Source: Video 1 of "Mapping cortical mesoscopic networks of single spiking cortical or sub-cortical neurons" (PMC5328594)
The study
The authors record spikes from single cortical or sub-cortical neurons in anaesthetised or awake transgenic GCaMP mice while imaging calcium across the dorsal cortex of both hemispheres. They average the imaging around each neuron's spikes to ask how its firing relates to wide-scale cortical activity.

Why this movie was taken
It is the cortical-neuron example. The cell was recorded in right barrel cortex during spontaneous activity. GCaMP is expressed in cortical excitatory neurons; the exact GCaMP variant and the anaesthetic state are not stated for this movie. Left panel: pseudocolour map of the GCaMP signal over both hemispheres, with no colour bar; areas outside the cortex and along the midline are black. It is an average over 453 spikes (printed), not one event. Green outline: region in left barrel cortex; red outline: comparison area. Right panel: DF/F (%) of the two regions in matching colours, -3 to 3 s; vertical line is spike time. Printed clock runs from -3.00 to 2.97 s, about 0.03 s per frame. No scale bar.

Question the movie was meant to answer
Does cortical calcium change around the time this neuron spikes, and if so where, when and in which direction?

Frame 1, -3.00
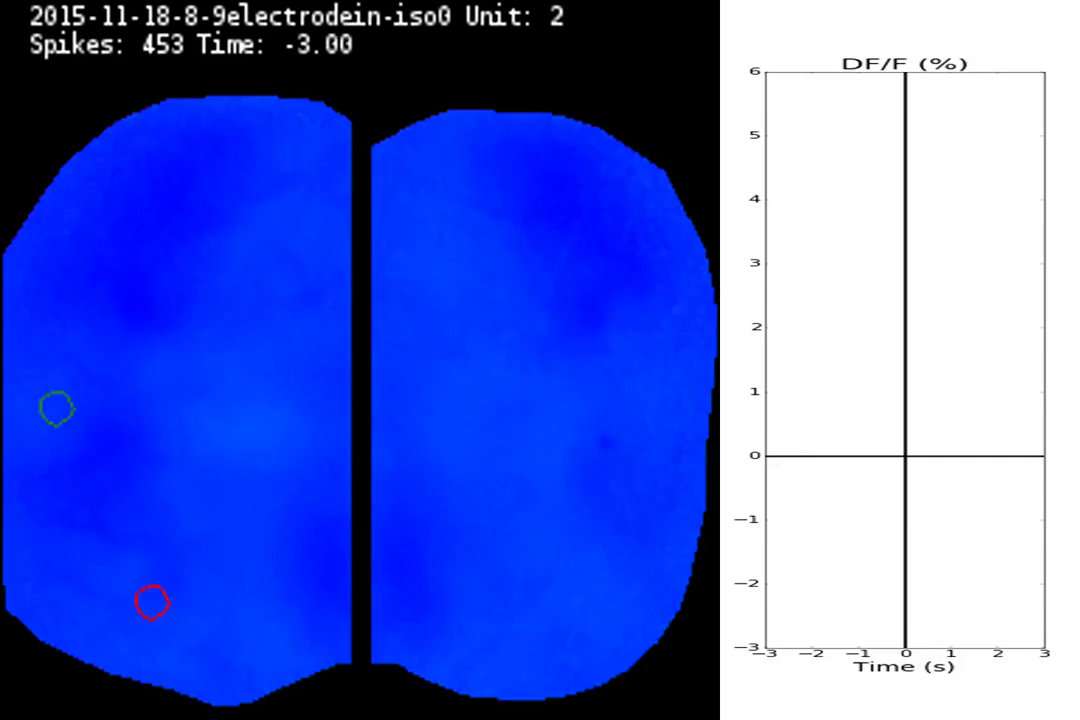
The dorsal cortex of both hemispheres is being watched through GCaMP in its excitatory neurons. When these cells fire or receive strong synaptic drive, calcium enters through voltage-gated channels and NMDA receptors, and the indicator brightens. At this scale each point pools many cell bodies, dendrites and axons, so the signal reports population activity, smoothed by indicator kinetics. Barrel cortex processes whisker input; from other work, it exchanges long-range excitation with motor and secondary somatosensory cortex, and with its opposite partner through the corpus callosum. One neuron in right barrel cortex serves as the time reference: averaging around its 453 spontaneous spikes cancels unrelated activity and keeps what consistently accompanies its firing. The left barrel region therefore tests for coupling across the midline, and the more posterior comparison area, probably visual cortex, tests whether any change is selective. Such coupling would show correlation, not that this one cell drives the network.

Three seconds before the spike, the average cortex is low and nearly uniform, with no focus in either barrel field. Weak, roughly mirrored patches across the hemispheres probably reflect residual shared bilateral fluctuations. Neither region's trace has begun, so direction and size of change cannot yet be judged.

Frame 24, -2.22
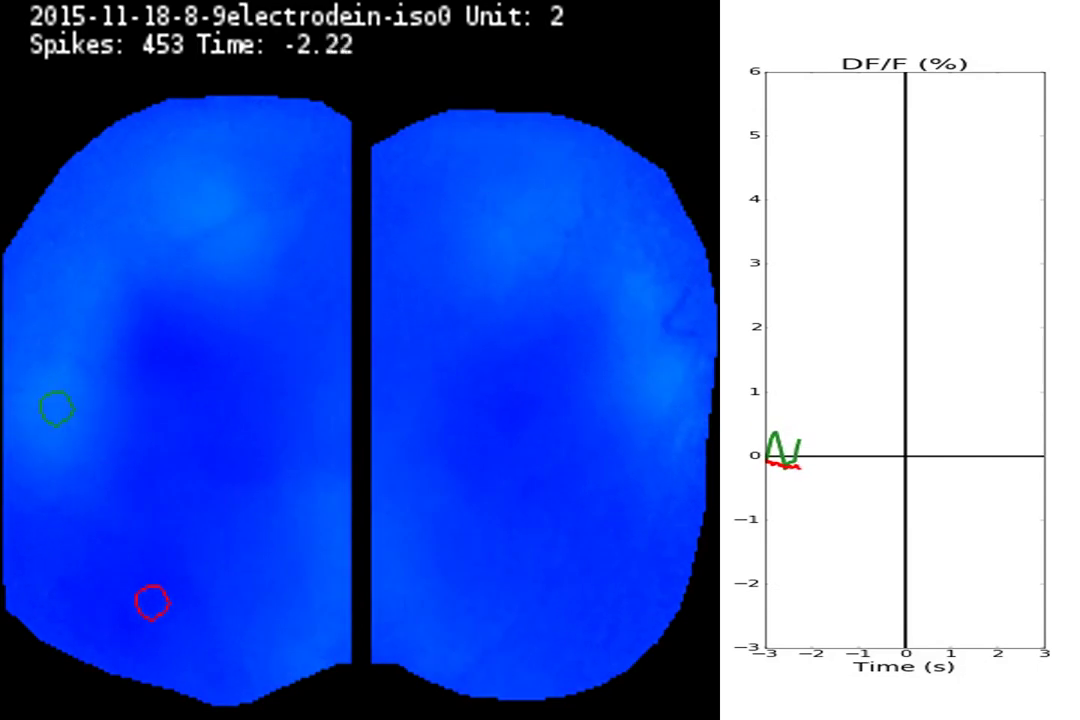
Barrel cortex on both sides goes through a small calcium rise and fall and has now reached a second small crest, still more than two seconds before the spike. The left barrel region reaches about 0.4% near -2.8 s, dips just below zero by about -2.5 s, and is back to roughly 0.25%. The posterior comparison area only drifts to about -0.2%, so the fluctuation is not a uniform whole-cortex signal.

The two rises recruit different partners. The first accompanies a more medial patch, probably somatosensory or parietal cortex; the current one joins a lateral sensory band to frontal, probably motor, cortex. Both are roughly mirrored across the midline, as expected if callosal links or shared thalamic input co-activate the hemispheres.

These swings may be residual spontaneous activity that averaging has not cancelled, or may reflect earlier active episodes if this neuron tends to fire in recurring bouts. Without error bars, they serve as a baseline against which any spike-linked change must stand out.

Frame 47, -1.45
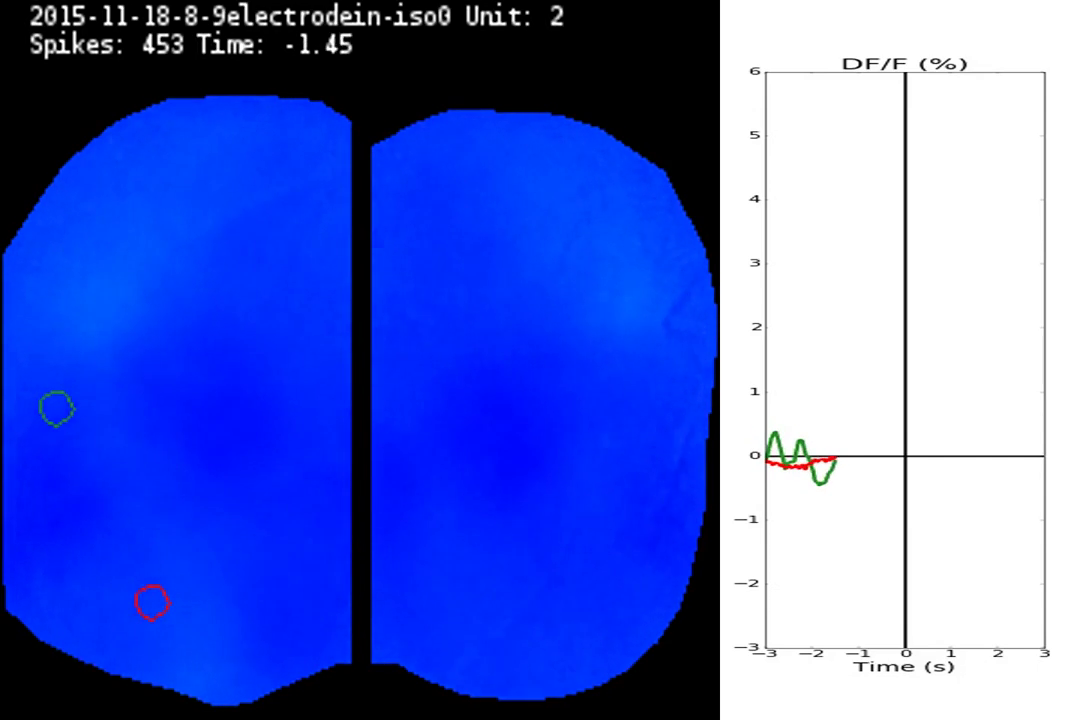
Barrel cortex on both sides loses its small calcium rise and drops below baseline together, then recovers. The left region falls from about 0.25% to a trough near -0.45% at about -1.8 s and is almost back to zero by -1.45 s, while the matching right lateral field darkens and lightens with it. The posterior comparison area instead creeps up from -0.2% to about zero, so the dip is not a global loss of signal.

As the barrel fields fade, a strip beside the posterior midline, probably retrosplenial cortex, brightens in both hemispheres around -2.1 to -2.0 s and then subsides. Medial frontal cortex dims next, and a weak anterolateral patch persists. Activity may be passing from lateral sensory to midline networks, although separate fluctuations could give the same order.

The dip probably reflects less shared excitatory drive as calcium clears; active inhibition or a blood-volume change absorbing light remain possible. It matches the earlier swings in size, so it does not yet mark a spike-linked response.

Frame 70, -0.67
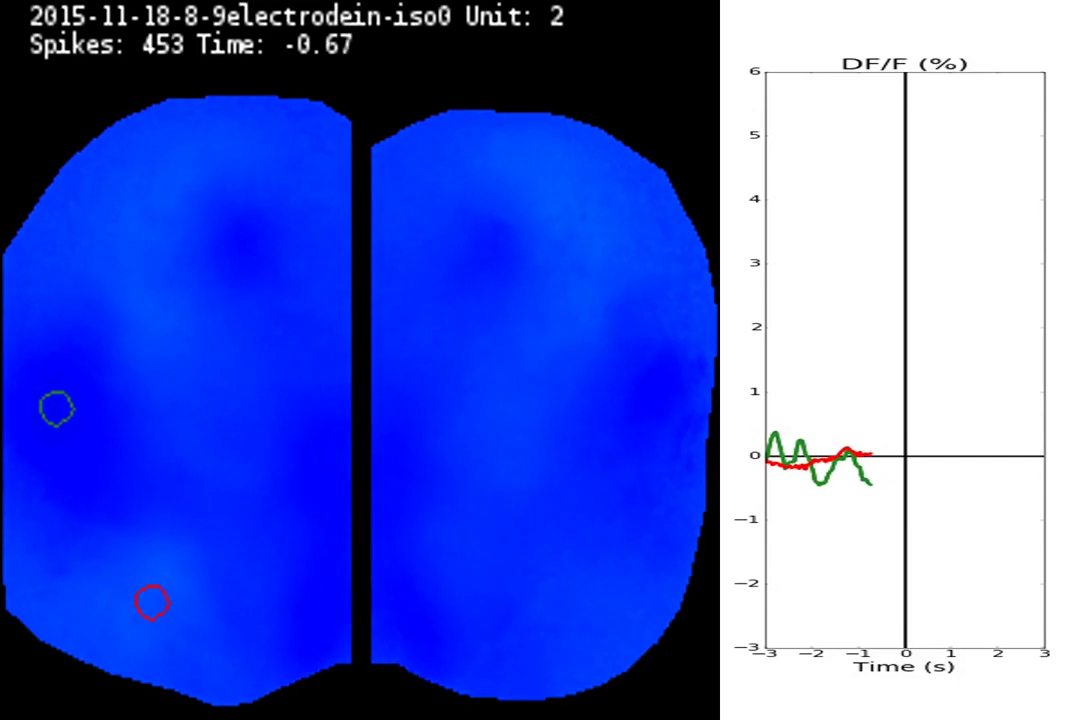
Barrel cortex on both sides recovers only to baseline, then loses calcium again as the spike approaches. The left region peaks near zero at about -1.2 s and falls to roughly -0.45% by -0.67 s. The right lateral field dims slightly later and over a smaller area, so the hemispheres are coupled but not identical. The comparison area peaks near 0.1% and settles just above zero, so the loss is again selective.

The earlier order recurs. The probable retrosplenial strip brightens on both sides around -1.04 s as the barrel fields begin to fade, then darkens, while a medial frontal focus, probably motor cortex, dims bilaterally. This repeat strengthens the idea of an organised lateral-to-midline sequence, though two cycles cannot prove propagation.

Barrel networks may be entering a quieter phase, with less recurrent excitation, that tends to precede this neuron's firing. The trough only matches the one near -1.8 s, so residual fluctuation remains possible.

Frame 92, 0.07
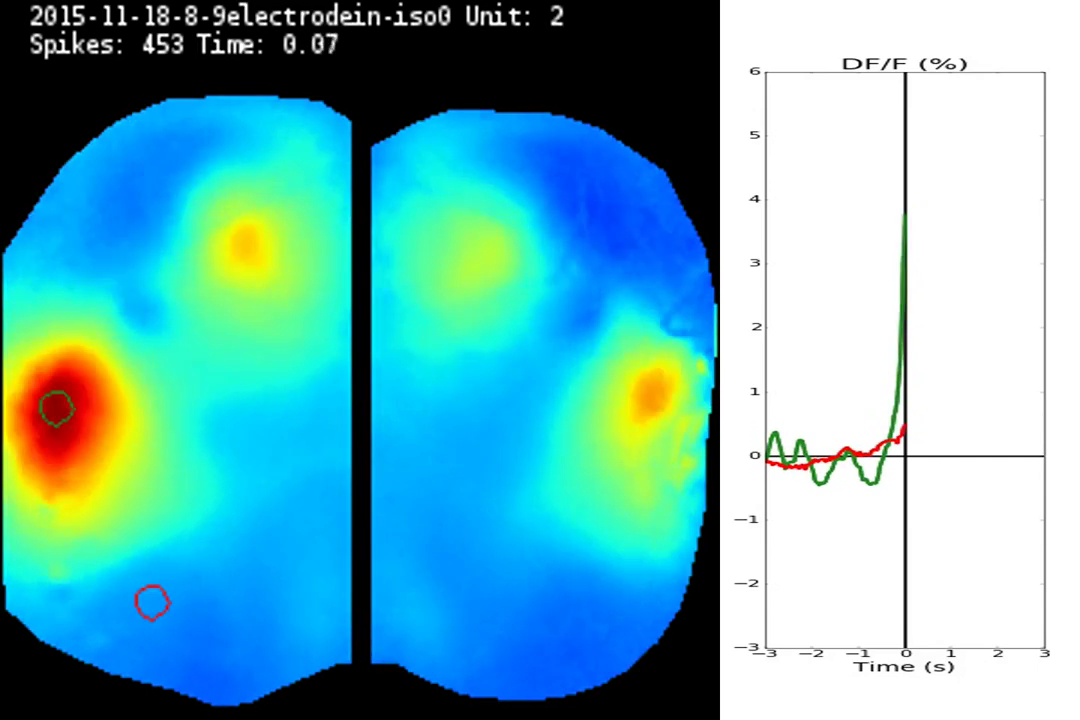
Barrel cortex on both sides surges with the spike, together with a medial frontal focus in each hemisphere, probably whisker motor cortex. The left region leaves its trough about half a second before the spike, passes 1% near -0.12 s and is close to 4% by 0.07 s, dwarfing the earlier swings, which now look mostly like baseline variation.

The rise shows first in the left barrel field and the cortex just behind it, by about -0.3 s, and the smaller frontal foci only stand out near -0.17 s. Relative to their own peaks, however, all four fields climb together, passing half-height within about 0.02 s of each other near -0.04 s. Such near-synchrony gives no sign of a slow relay from sensory to motor cortex; fast reciprocal excitation or shared thalamic drive would both fit. The anterolateral strips do lag, by about 0.1 s, and the comparison area reaches only about 0.5%, so a strong regional response sits on a weak widespread rise.

Because calcium climbs before the spike, this neuron probably joins a building network event. Spikes late in bursts would also add pre-spike signal. The left response, about 3.9%, exceeds the 2.7% on the recorded right side, where the electrode or tissue disturbance may mask fluorescence near the lateral edge.

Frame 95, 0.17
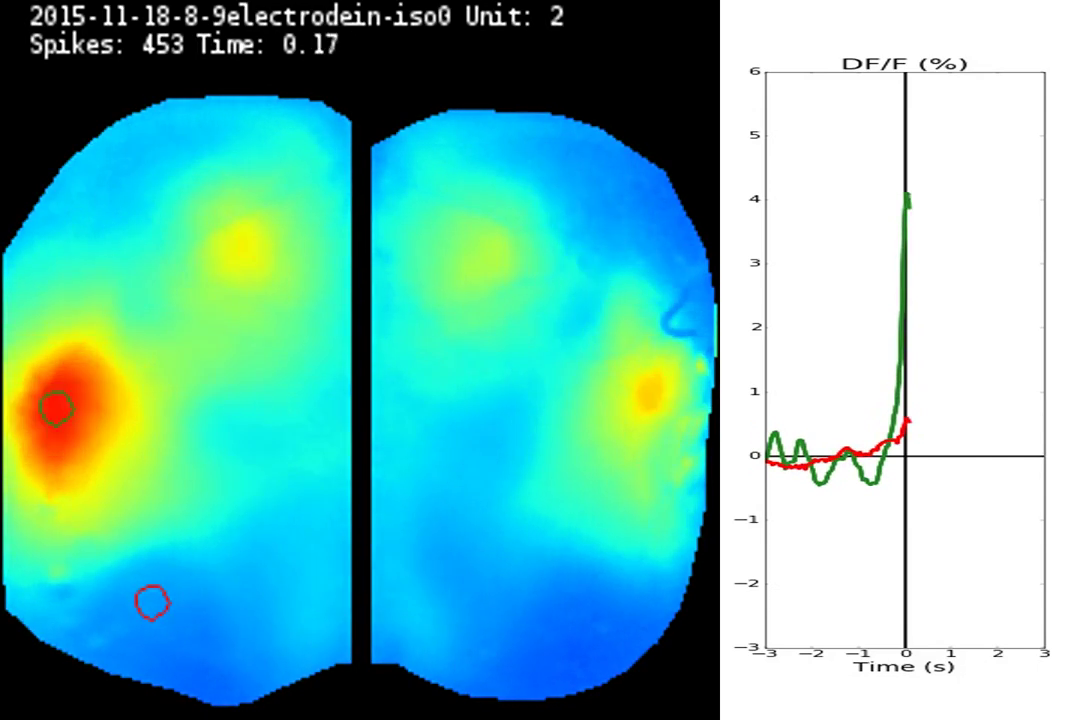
The barrel fields pass their peak and decline, while activity spreads into the cortex around them. The left region tops out near 4% at about 0.07 to 0.10 s and is already down to about 3.4%. The right barrel field and both frontal foci also peak near 0.1 s and fade more gently.

Meanwhile the gap between the left barrel field and frontal focus fills in, the anterolateral strips brighten on both sides, and the posterior midline strip, probably retrosplenial cortex, begins to rise. Light scattered from the barrel core would fade with it, so these neighbours are probably recruited later, through horizontal and long-range excitatory connections. Averaging differently timed events could also look like spread.

The early decline suggests calcium entry is falling below clearance, probably as feedback inhibition and synaptic depression curb firing. The comparison area levels off near 0.5 to 0.6% and the lateral part of posterior cortex stays low, so the spread is largely confined to sensory, motor and midline territory.

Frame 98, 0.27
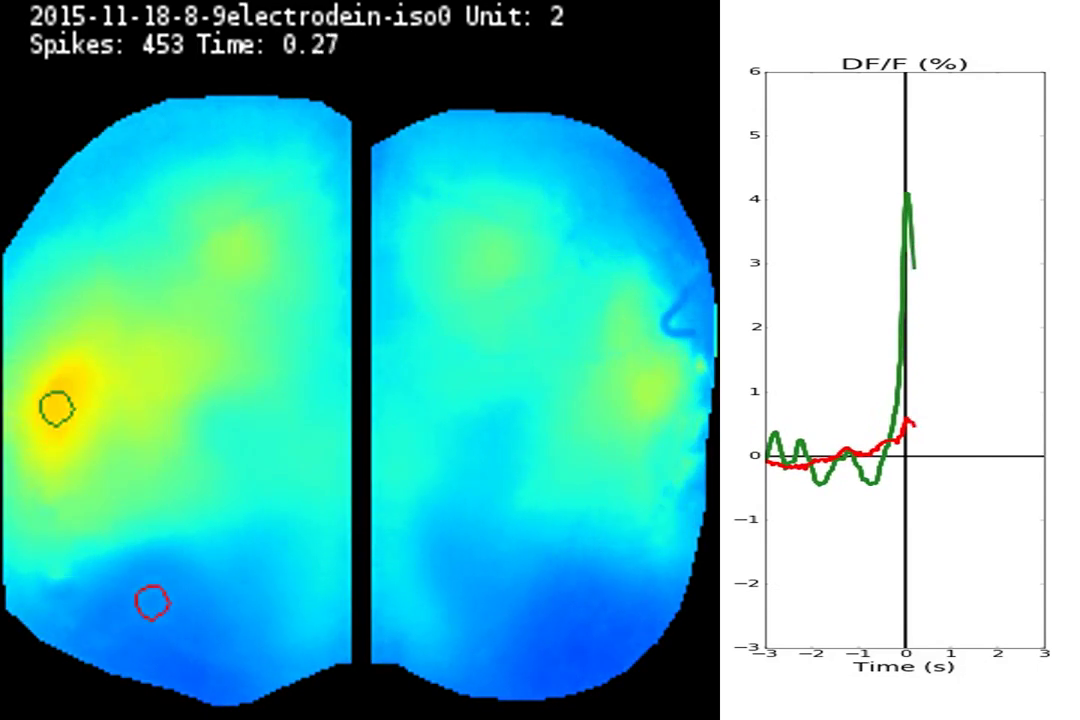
Barrel cortex is rapidly losing calcium on both sides, while activity moves into the somatosensory cortex medial to it and toward the posterior midline. The left region falls from about 3.4% to 2.5% in 0.1 s, and the right barrel field and both frontal foci dim with it. More than a quarter of the signal gone that quickly suggests that firing in the original foci has dropped sharply, leaving pumps and buffers to clear calcium and GCaMP to release it. Indicator kinetics blur the true end of firing.

On the left, a broad tongue between the barrel field and frontal focus keeps brightening, probably limb and trunk somatosensory cortex. Its rise as the barrel core falls strengthens the case for later recruitment over scattered light, though a mixture of differently timed events remains possible. Medial cortex on the right rises more weakly, so the late phase is bilateral but uneven.

The probable retrosplenial strip also climbs, evenly on both sides, to nearly 0.9% while the barrel fields fall. This looks like the lateral-to-midline order seen twice before the spike. The comparison area eases to about 0.4%, so the spread still largely spares probable visual cortex.

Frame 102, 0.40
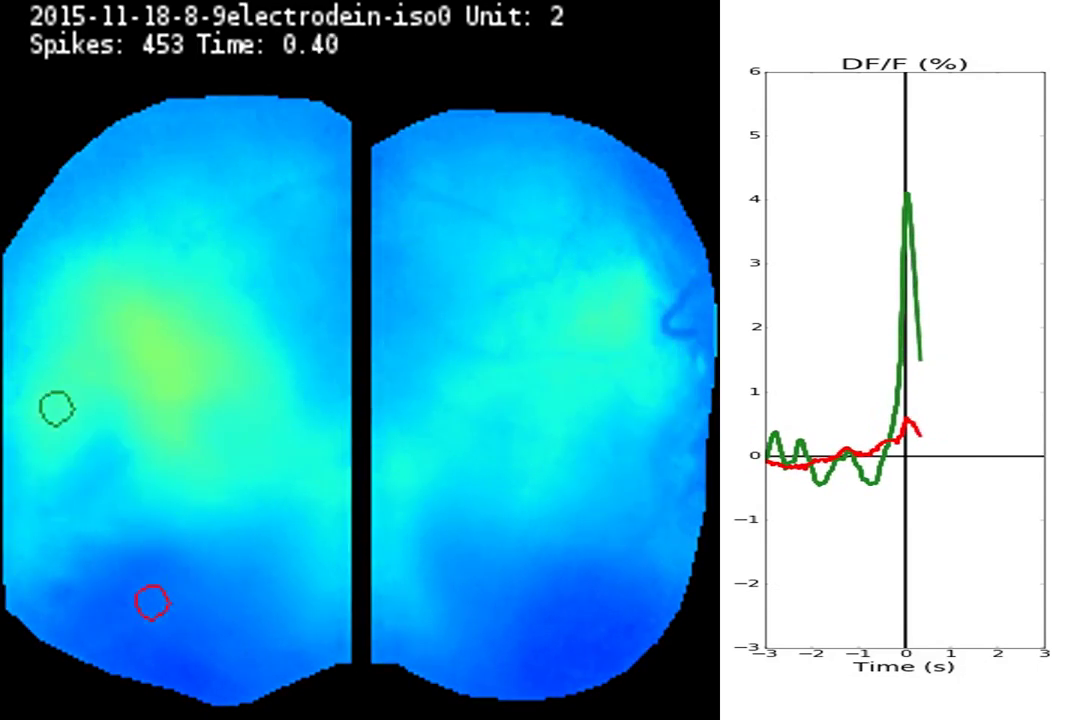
Activity in the original barrel foci is collapsing, leaving the later-recruited medial somatosensory cortex as the brightest territory. The left region falls steadily from about 2.5% to 1.2% in 0.13 s, while the right barrel field shrinks to a weak anterior remnant and both frontal foci disappear. The left medial patch now also dims, but from a later maximum near 0.3 s, so its neurons probably stopped firing after those in the barrel core. Light scattered from the core could not outlast it this way, though mixed event timings still could.

The probable retrosplenial strip peaks last, at about 0.9% on both sides near 0.34 s, roughly a quarter of a second after the barrel fields and well above the posterior cortex beside it, while anterior midline cortex darkens. This repeats the earlier lateral-to-midline order at larger size. Activity may be handed on through medial cortex, although a later, separate midline input would look similar.

Calcium clearance after reduced firing probably explains most of the fall. Faint vessel-like lines in frontal cortex could mean blood absorption, or simply vessels that carry less indicator signal. The comparison area slips to about 0.25%.

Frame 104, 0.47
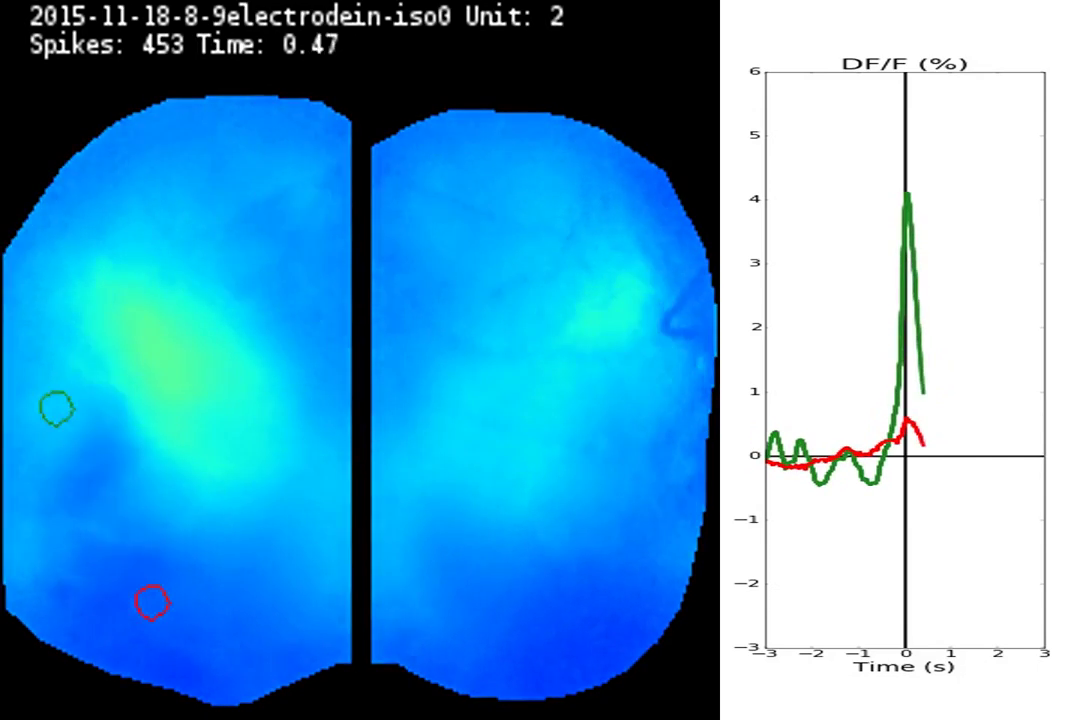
Calcium is now clearing across nearly all of sensorimotor cortex, and what remains on the left is an oblique band of the later-recruited somatosensory cortex, medial to the barrel core. The left barrel region falls from about 1.2% to 0.7% in 0.07 s. The absolute rate of loss is slowing, but the fraction lost per unit time is growing, which simple clearance toward the average would not give; the signal may be heading below it. The band dims too, but still outlasts the barrel core, whose posterior-medial surround is now among the darker parts of the hemisphere.

On the right, medial cortex fades to a faint plateau, while a small anterior patch beside the electrode persists. It roughly mirrors the left band's anterior end, so it is probably the same late phase, less strongly expressed.

The probable retrosplenial strip falls quickly on both sides, from about 0.8% to 0.6%, so its late excitation is ending as well. The comparison area slips below 0.2%.

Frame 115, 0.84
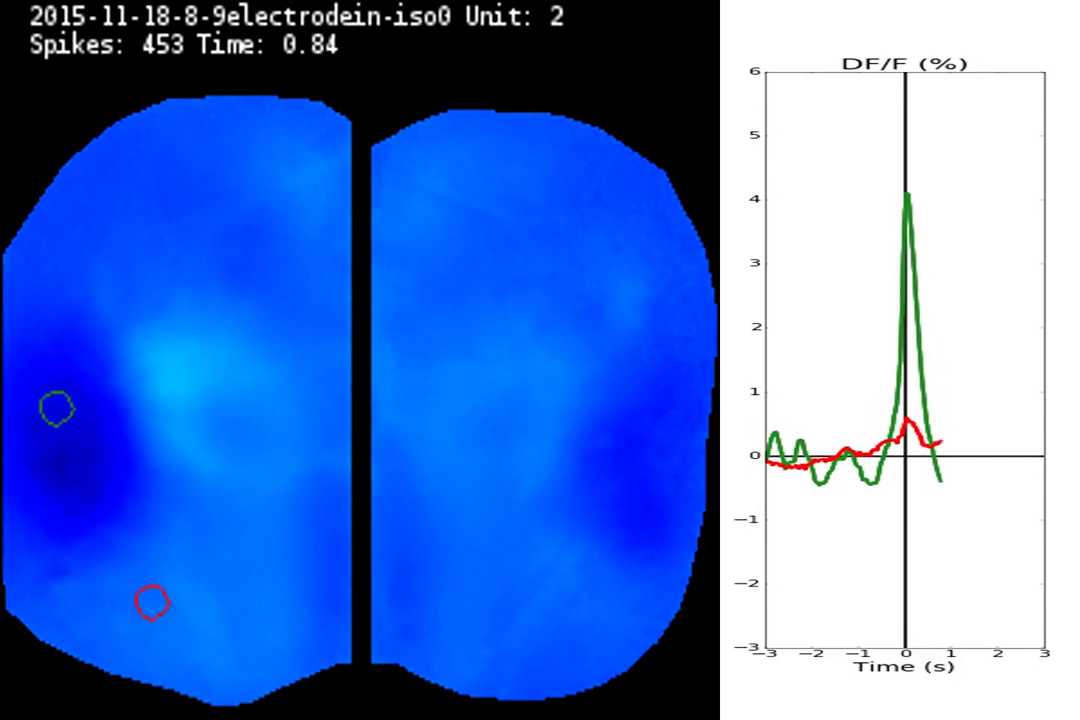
Barrel cortex now drops below its average calcium level on both sides, passing from simple clearance into an undershoot. The left region falls from about 0.7% through zero near 0.65 s to roughly -0.5%. The deepest loss starts just posterior-medial to the outlined region, where signal was already low, then spreads across the barrel field. A weaker mirror-image dip appears on the right by about 0.7 to 0.8 s.

Calcium clearance alone should level off at baseline, so ongoing firing has probably dropped as well, through inhibition or withdrawn recurrent excitation. Blood-volume increase is a strong alternative: in other work, whisker-evoked GCaMP signal that is not corrected for blood peaks first and then dips below baseline as the haemodynamic response reaches its peak (PMC5003860). Temporal filtering could also exaggerate the dip, which at the outline only slightly exceeds the pre-spike troughs.

The later-recruited somatosensory band shrinks to a small anterior remnant with a faint arc behind it. The comparison area edges back up to about 0.2%, so the suppression is regional. The probable retrosplenial strip has returned close to its pre-surge level.

